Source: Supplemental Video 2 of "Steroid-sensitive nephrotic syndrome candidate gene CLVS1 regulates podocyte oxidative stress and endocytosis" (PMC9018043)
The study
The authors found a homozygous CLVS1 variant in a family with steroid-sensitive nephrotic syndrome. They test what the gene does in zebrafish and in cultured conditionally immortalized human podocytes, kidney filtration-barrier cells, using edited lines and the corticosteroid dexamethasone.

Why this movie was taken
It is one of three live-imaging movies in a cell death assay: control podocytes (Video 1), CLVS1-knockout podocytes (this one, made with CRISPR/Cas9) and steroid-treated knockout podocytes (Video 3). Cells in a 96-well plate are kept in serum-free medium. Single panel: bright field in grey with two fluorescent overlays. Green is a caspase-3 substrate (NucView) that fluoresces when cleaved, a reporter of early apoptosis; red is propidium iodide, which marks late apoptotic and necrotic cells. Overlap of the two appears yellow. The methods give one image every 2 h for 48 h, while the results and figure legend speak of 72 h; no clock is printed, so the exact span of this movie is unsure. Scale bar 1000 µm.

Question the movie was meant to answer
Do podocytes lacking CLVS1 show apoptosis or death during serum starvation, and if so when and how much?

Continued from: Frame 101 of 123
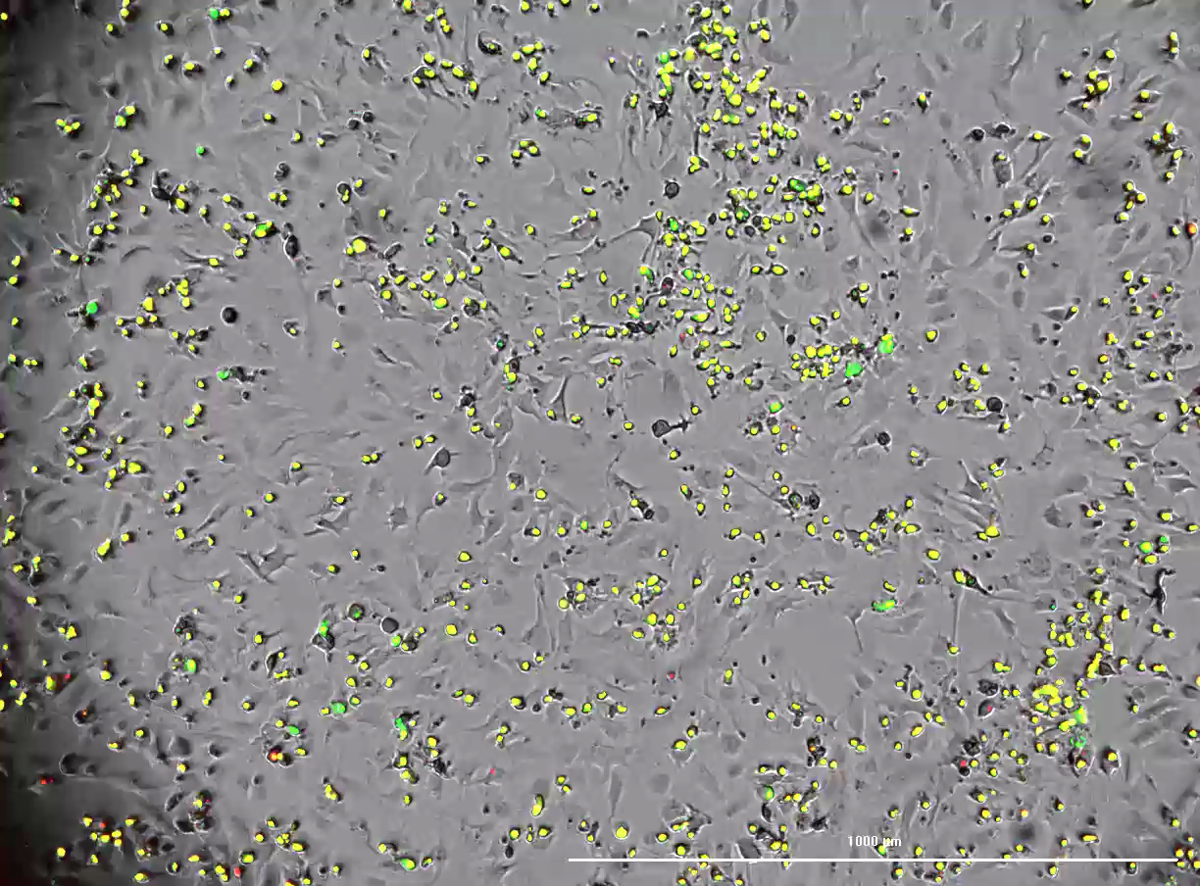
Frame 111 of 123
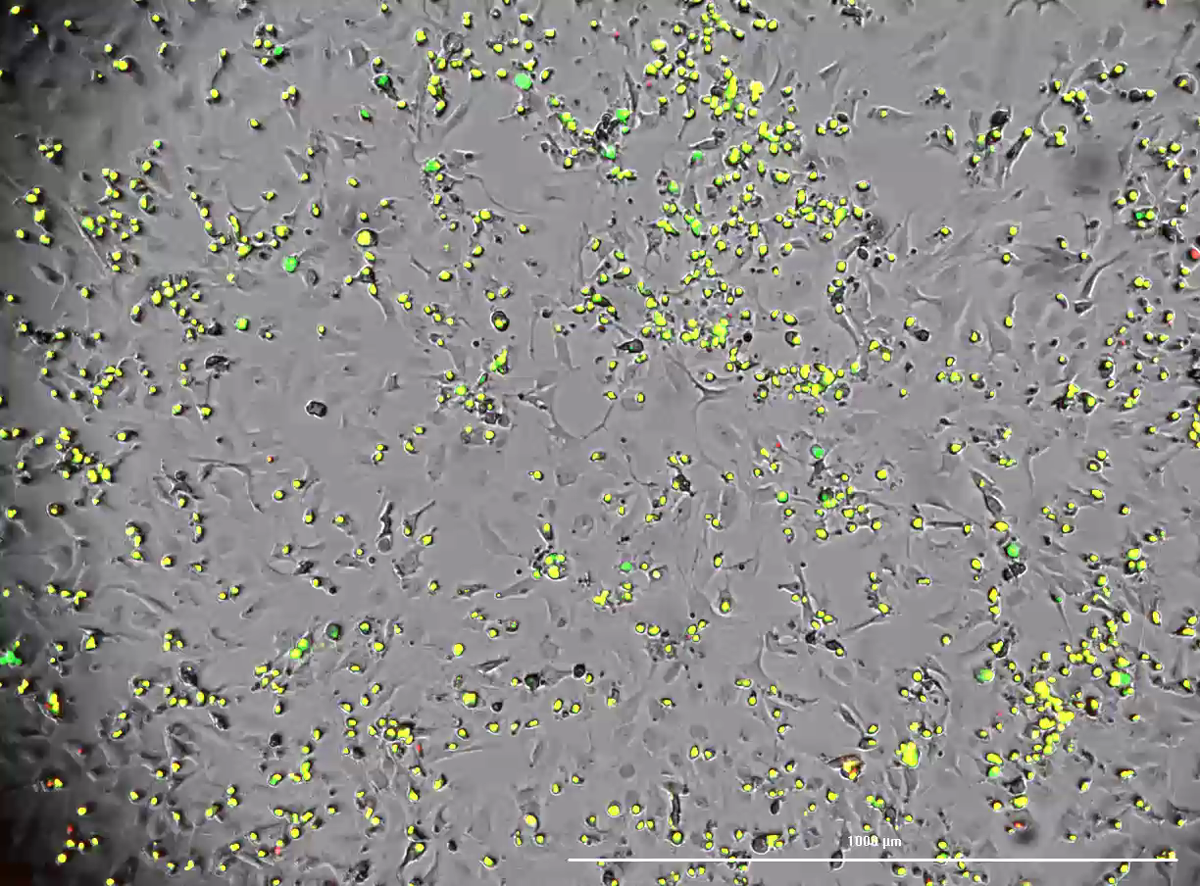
Apoptosis in the knockout podocytes continues at a similar pace, still replenished by cells that contract first. In the right half, between the central chain and the right patch, a dark, knobbly, unlabelled cluster is partly replaced by a NucView-bright cell one image later. Beside the top cluster, a contracted group also gains several NucView-bright cells.

Earlier caspase-positive cells have mostly progressed. The large pair at the right end of the central chain is double-labelled, and the irregular cell left of the right patch leaves only small double-labelled remains within one image. A rounded NucView-positive cell beside that patch still largely excludes propidium iodide over one image, so the delay remains variable.

Near the lower right, a dark, rounded cell with small propidium iodide spots becomes a larger, irregular body with stronger propidium iodide and some NucView. This fits a cell carrying dead fragments that later died, although gathered debris could look similar. Many flat, nucleated podocytes persist, but the gaps between them have widened and many survivors are stretched thin, so the sheet is failing gradually rather than collapsing at once.

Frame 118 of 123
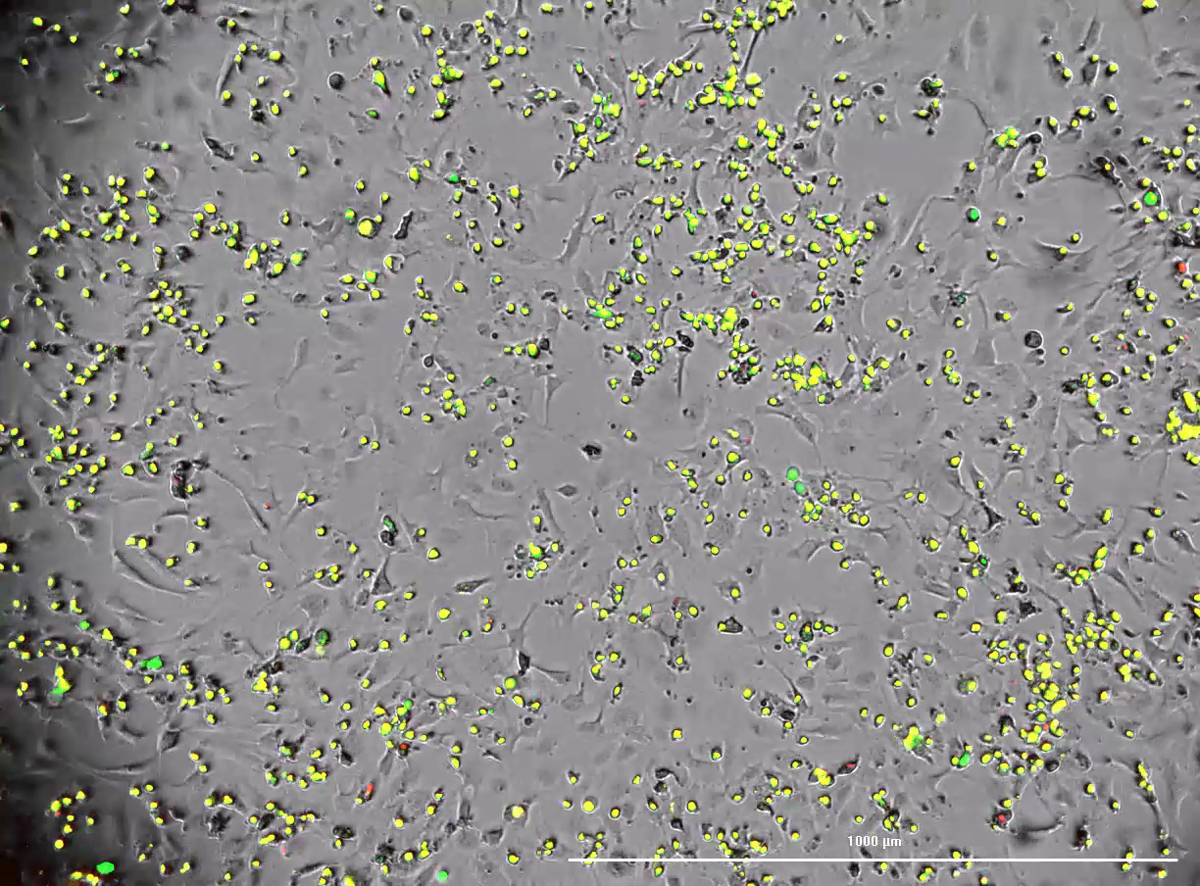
Apoptosis among the knockout podocytes keeps its pace, with each round of caspase-3 activation replaced by another. Most NucView-bright cells in the top cluster and right patch have given way to double-labelled bodies, while new ones appear near the right edge, along the lower edge and at the shadowed edge. There, one lights up where dark, contracted cells stood one image earlier.

Collapse does not lead straight to caspase activation. A branched podocyte left of centre contracts into a dark, knobbly clump, yet a step later it carries only small propidium iodide spots and no clear NucView, so it may be dying slowly or gathering debris. A nearby elongated, contracted cell gains only weak NucView. The dim, rounded NucView-positive cell, now in the lower left, still shows little propidium iodide; it is the one already NucView-positive by frame 44.

A two-lobed, unlabelled cell left of centre, pinched as in late division, is gone one image later without labelled remains. It may have divided and respread, though a detached cell would also go uncounted. Between the remains, long, unlabelled podocytes stretch across widening gaps, showing that survivors remain motile.

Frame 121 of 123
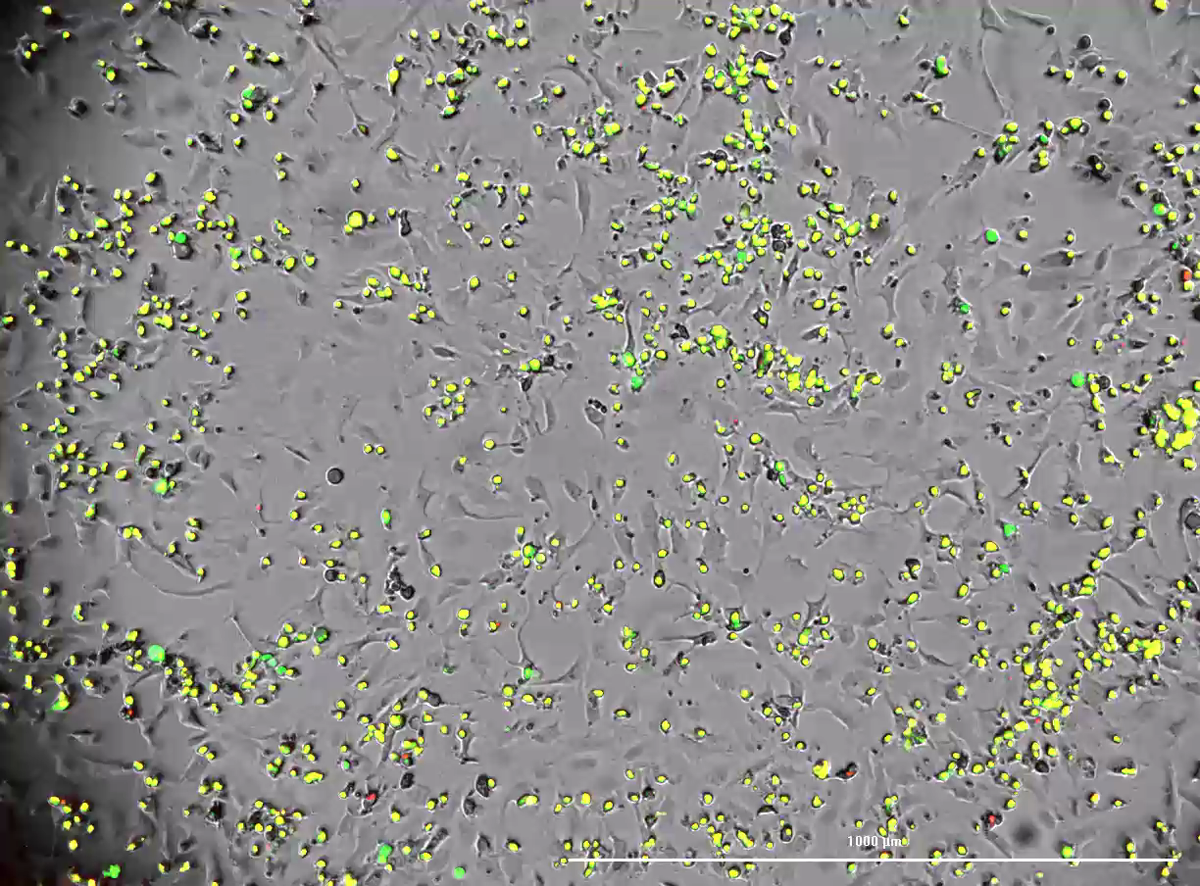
The knockout podocytes end much as they have been running: contracted cells keep activating caspase-3, with no sign that death is levelling off. Right of centre, a dark, star-shaped, unlabelled cell gives way to a NucView-bright one, and a speckled, weakly positive cell above it becomes bright and compact while still excluding propidium iodide. Caspase output therefore probably builds up before the membrane fails.

The elongated, contracted cell left of centre also brightens. A NucView-positive body now lies near the knobbly clump that had only propidium iodide spots, suggesting delayed apoptosis there rather than simply gathered debris.

The NucView-bright pair right of centre shrinks and partly gains propidium iodide. The dim, rounded cell in the lower left still shows little, about 46 h after it was first followed, so caspase-3 signal does not always end in membrane failure. Spread, unlabelled podocytes persist among the remains, but wide gaps separate them. Death is thus asynchronous, cumulative and largely apoptotic. The control field over the same number of images keeps a closed sheet and ends with fewer than half as many labelled bodies, which fits a cost of CLVS1 loss, though one field each cannot prove it.

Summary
CLVS1-knockout podocytes in serum-free medium died one by one, mostly through apoptosis. Cells often contracted or became knobbly, activated caspase-3 (NucView), then lost membrane integrity (propidium iodide), usually within one or two images, and left compact double-labelled remains. No clock is printed, but the movie holds 37 distinct images; at the stated 2 h spacing that is exactly 72 h, matching the results and legend rather than the 48 h in the methods. At the start, the sheet was nearly confluent with about 40 labelled bodies. Deaths rose by frame 18 (10 h), were widespread by frame 31 (18 h), and accumulated at a fairly steady pace through frames 68 (40 h), 94 (56 h) and 121 (72 h). NucView-only cells stayed few because new ones replaced those that progressed. Smooth round cells, some probably dividing, became scarce after about 34 h. Cell-free gaps opened from about 52–56 h and widened to the end, leaving stretched but motile survivors.

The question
Yes: these knockout podocytes undergo extensive apoptosis and death during serum starvation. Counted labelled bodies rise from 38 at the start to 95 at 10 h, 155 at 18 h, 428 at 40 h, 626 at 56 h and about 790 at 72 h, with no clear plateau. These are not cell counts, because one cell can fragment, bodies merge in knots, detached cells vanish and remains persist. Counted the same way, the control field (Video 1) goes from 16 to 47 at 18 h, 119 at 40 h and 347 at 72 h, reaches the knockout's 18 h level only at about 46 h, and keeps a closed sheet. Serum starvation therefore kills control cells too, but later and less. The steroid-treated knockout field (Video 3) ends at about 174. The difference fits greater sensitivity after CLVS1 loss and protection by steroid, but each is one field with its own starting density and baseline; replicates and rescue are needed.

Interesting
1. Contraction often precedes NucView (frames 24–31 and 94–101). Lost adhesion or actomyosin contraction could precede, or even help trigger, death; caspase activity below detection is an alternative. In stressed fibroblasts, loss of the kinase ROCK1 reduced contraction, detachment and caspase activation together [PMC3942480], so a contractile step upstream is plausible. The order is fairly sure in the cells followed, the cause is not. Test with faster imaging, adhesion and actin markers, and caspase or ROCK inhibitors.

2. Deaths cluster in place, but not detectably in time. Labelled bodies have about 1.6 times as many neighbours within 100 µm as random positions would at 18–22 h, falling to about 1.15 times at 72 h as deaths fill the field. Cells that are NucView-only in the same image are no closer together than cells drawn from neighbouring times, although few are present at once. Vulnerable patches or gathering of remains explain this as well as signals from dying cells, and the other two fields are at least as clustered at the end, so it is not special to the knockout. Test by tracking cells at higher time resolution and changing density or medium flow.

3. One rounded cell left of centre stays NucView-positive with little propidium iodide in every image from frame 44 to the end, about 46 h. Its NucView fades until about 44 h, then partly returns. Most NucView-only bodies that can be found again carry propidium iodide within 2 h, so this cell is a strong exception. It may tolerate limited caspase activity, or be dead with an unusually intact membrane. Its continuity is fairly sure, its state is not. Test with a ratiometric caspase sensor, a mitochondrial potential dye and serum restoration.

